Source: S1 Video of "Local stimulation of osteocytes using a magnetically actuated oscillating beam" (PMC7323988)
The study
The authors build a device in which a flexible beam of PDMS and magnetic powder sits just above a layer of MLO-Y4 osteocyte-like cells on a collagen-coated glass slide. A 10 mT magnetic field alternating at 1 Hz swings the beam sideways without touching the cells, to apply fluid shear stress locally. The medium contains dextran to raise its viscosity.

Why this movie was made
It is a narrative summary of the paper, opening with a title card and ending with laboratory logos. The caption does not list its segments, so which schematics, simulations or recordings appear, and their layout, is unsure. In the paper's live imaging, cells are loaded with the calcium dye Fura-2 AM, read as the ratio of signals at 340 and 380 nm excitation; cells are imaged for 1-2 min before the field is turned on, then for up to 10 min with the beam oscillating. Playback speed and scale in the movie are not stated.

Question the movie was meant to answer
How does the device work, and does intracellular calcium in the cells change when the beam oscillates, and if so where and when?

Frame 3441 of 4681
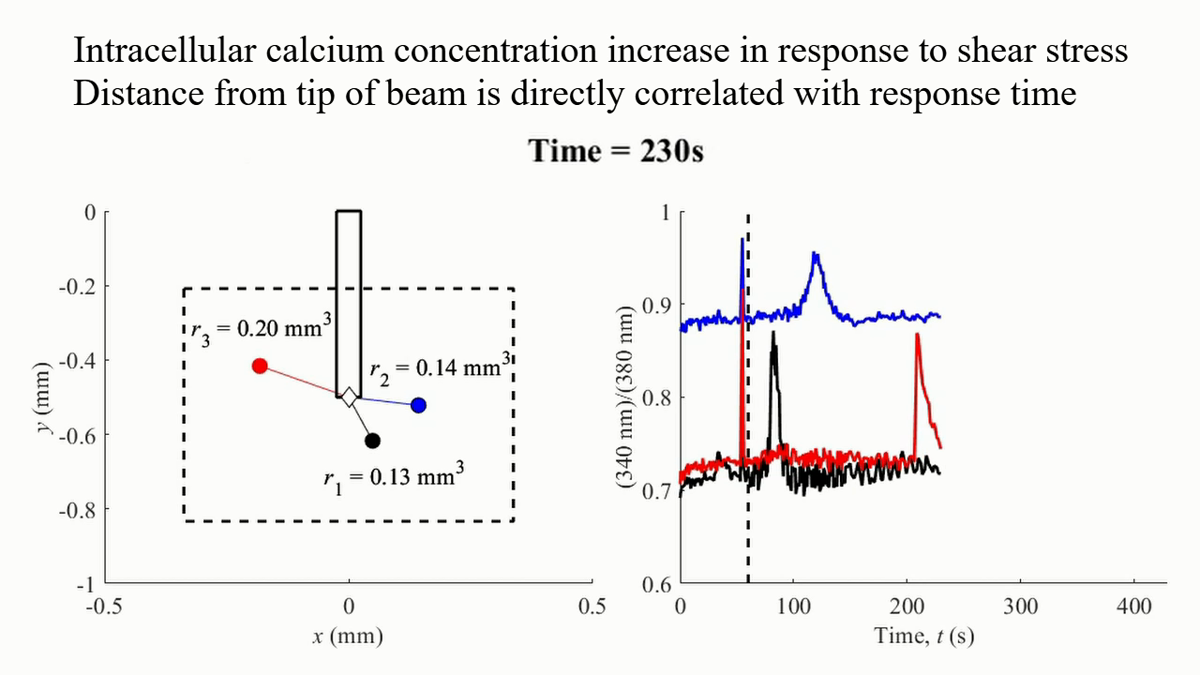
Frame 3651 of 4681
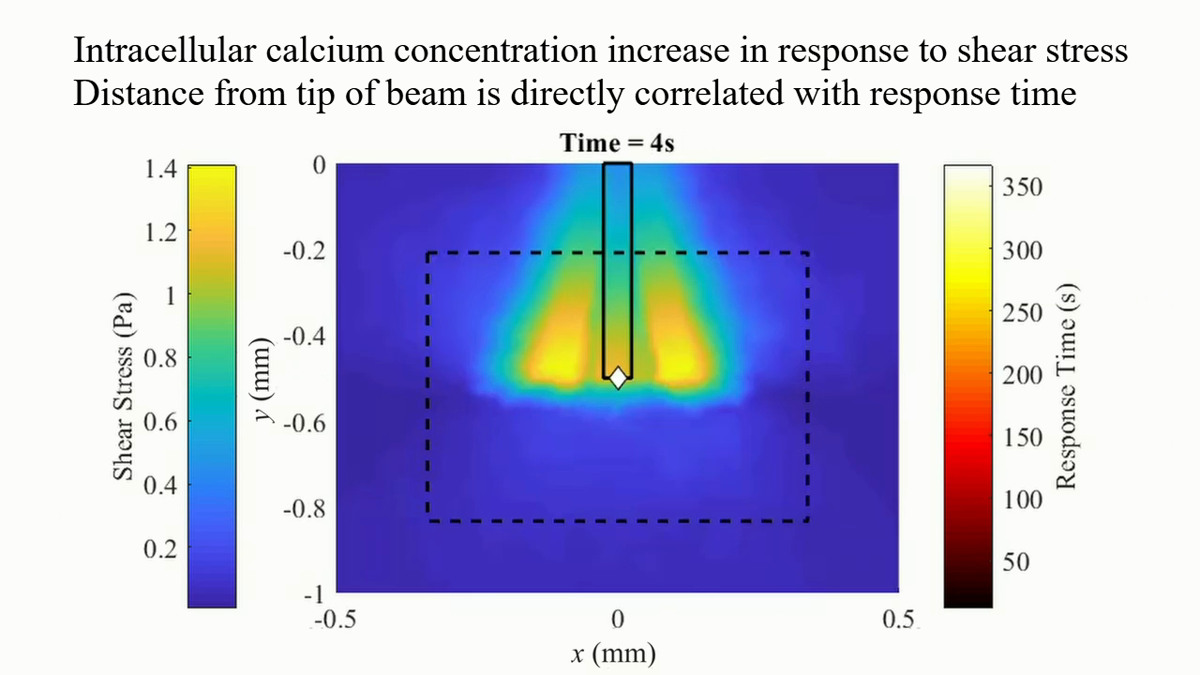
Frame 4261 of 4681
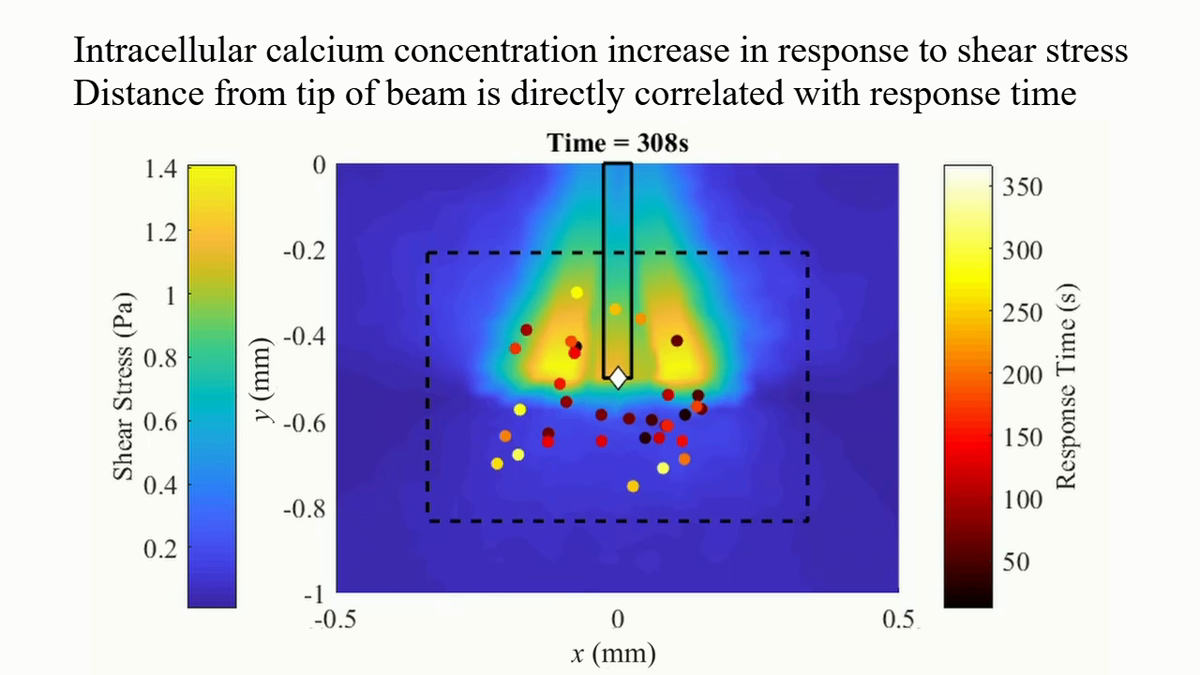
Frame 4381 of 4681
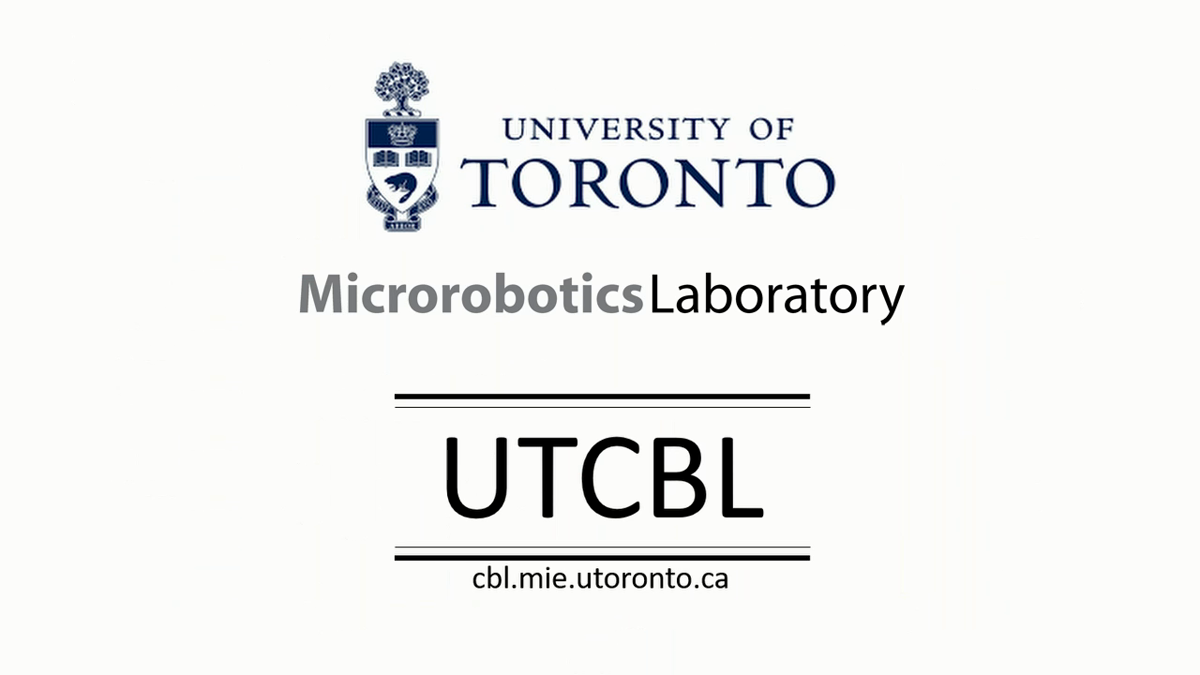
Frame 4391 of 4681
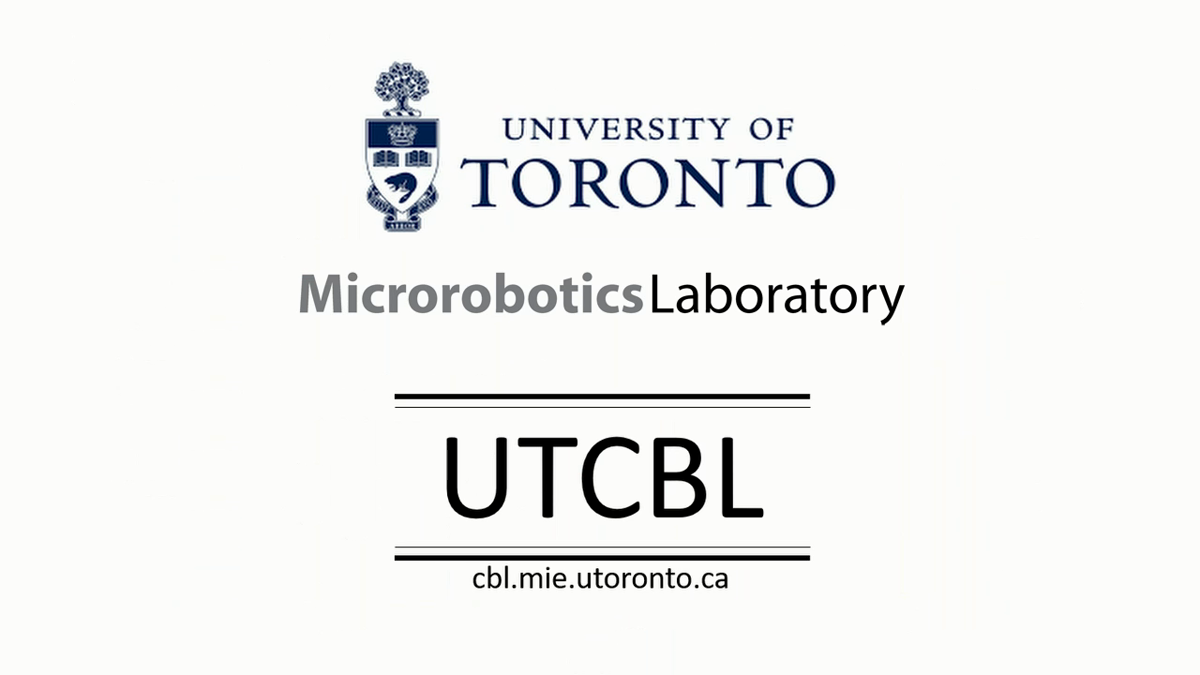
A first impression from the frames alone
No marked calcium responder lies within about 0.08 mm of the tip. Seen: every mark up to 312 s lies at least about 0.08-0.09 mm from the tip, leaving an empty disc, and the late additions in my notes are farther still. The first marks are at about 0.1 mm or more. Raw images from the recording show fluorescent cells at and just beyond the tip, so the gap is probably not an absence of cells, if the fields are comparable. Inference: if the tip were the source of a direct shear response or a released messenger, the closest cells should be the easiest to recruit. They may respond but be excluded because the beam's shadow spoils their ratio, may be damaged or dye-depleted, may already be desensitised by the earlier disturbance, or may see messenger washed away by the sweeping tip. Shadowing is less convincing for cells beyond the tip's end. Marks are few (about 35), so chance is not excluded.

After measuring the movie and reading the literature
Empty ring around beam tip partly misplotted
The movie's map seems to show that no bone cell within about 0.09 mm of the vibrating tip responded, but the paper's own distance plot puts two of its 39 cells at 0.071 and 0.077 mm, and the smaller gap that remains rests on about one to four expected cells.

Do osteocytes nearest a sweeping beam fail to raise calcium? That would need the silent cells and each trial's positions, and neither is available, so the mechanism is untested.

What is seen: on the movie's response map 0 of 39 responders lie within 0.08 mm of the tip, the nearest at 0.090 mm. The first reader saw the picture correctly.

The picture is misregistered. Each dot appears at its response time and can be paired with the paper's distance-time plot. In the 17 of 39 dots paired by time alone, map distances are too long in 10 of 10 cells below the tip and too short in 6 of 6 above it. Moving the reference 18 um and shrinking y by 4% predicts held-out distances to 0.45 um, while shuffled pairings never do better than 36 um. Three example cells in Fig 6 and in the movie's trace panel sit where the corrected coordinates put them, so the map looks like the odd one out. One caution: the red cell's trace rises 144 s after field-on, whereas its matched dot appears at 163 s. In the plotted distances two responders lie at 0.071 and 0.077 mm, inside the claimed empty disc.

A hole of 0.071 mm remains. Cells exist there in both visible fields, but they are few: 2-6 of 101-132 within 0.3 mm in the recording and 2 of 52 in Fig 5b. Drawing 39 responders from them leaves the hole empty 13-50% of the time. Against this reading, 18 responders within 0.15 mm would put about 4 inside if spread uniformly (P 0.012), or P 0.03-0.24 from visible cells. The radius was chosen after looking. The beam spans 15-16% of the field, about twice its drawn width on the map, so it crosses part of the disc; three trials were overlaid by position from a beam corner, and 20 um of error per trial would move the nearest cell between 0.037 and 0.085 mm. That shadowing or registration actually made the hole is inference.

Damage, desensitisation and washout are neither needed nor excluded. A mild hint survives: three cells at 0.115-0.137 mm answered within 11-18 s, before the two nearest at 61-67 s. The paper reports a slight non-significant trend to more responses nearer the beam.

The useful result is a warning about the figure. The map in the movie, and apparently Fig 5a, misplaces responders, and the Fig 5b scale bar implies a window half as wide as the one drawn. Which scale is right is unknown. In the papers opened, of which PMC5640625 is nearest outside the source, I found no silent disc.

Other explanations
(1) Beam shadow or exclusion: plausible partial cause, about 40% (overlaps with the main explanation). For: raw beam twice its drawn width on map scale, cells beneath it dim. Against: two marked cells lie at or beside the drawn beam; no exclusion rule is stated; trace noise before and after field-on gave no clear sign of shadow modulation. Needed test, raw ratios of near-tip cells, cannot be run.
(2) Real refractoriness, damage or washout near the tip: about 10%. For: the two nearest cells (Fig 5c 0.071, 0.077 mm) answer at 61-67 s while 3 of 39 answer at 11-18 s from 0.115-0.137 mm; ring null P 0.012. Against: those nearest cells do respond. Fig 1f shows no effect of the magnetic material on death but does not test sweeping. Needed tests, silent cells and a damage dye, cannot be run.
(3) Desensitisation by the disturbance near 55 s: under 5%. Two of 3 example cells (red, blue) show the spike and still respond later. None of the 3 is within 0.12 mm, so this does not test near-tip cells.
(4) Chance alone at 0.071 mm: not separable from the main explanation; P 0.11-0.50 over 0.3 mm, 0.012-0.24 over 0.15 mm.
(5) No cells at the tip: rejected for the 2 fields visible; unknown for the 3 scored trials.

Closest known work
Nearest: PMC7323988 (source, opened): the same 39 cells and the same empty area in Fig 5a; Fig 5c has cells at 0.071 and 0.077 mm; does not discuss a gap. Left as new: only that the map and the distance plot disagree. PMC5640625 (opened, passages): Fura-2 imaging of mechanically triggered astrocyte waves, persistent increases near and slower ATP-borne transients far; different cells and point contact; no central silent zone in the passages read. PMC13176535 (opened, passages): magnetic artificial cilia; no calcium-distance map in those passages. PMC5859015 (opened for keywords only, no match): flow-evoked osteocyte calcium oscillations and vesicles from its abstract. Six searches gave no report of a silent disc.

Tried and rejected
A pure y stretch (best 0.87) left errors up to about 33 um, signed by side of the tip. The first report called the correction two-parameter; it has four, of which two depart clearly from identity. The beam width used in a check for the movie was an eye estimate (100 px); measured, it is 119 px. Jittering trial origins on corrected positions (random assignment of dots to trials): nearest distance 5-95% range 0.037-0.085 mm at 20 um, 0.023-0.083 at 30 um, so the radius is fragile, but the true registration error is unknown. Largest empty disc among sampled centres lies near the tip, 0.099 mm radius on the misplotted positions, against 0.06-0.07 elsewhere: this counts for a special tip. Trace noise test uninformative; automatic black onset in a check invalid. Cell segmentation is approximate (compressed video).

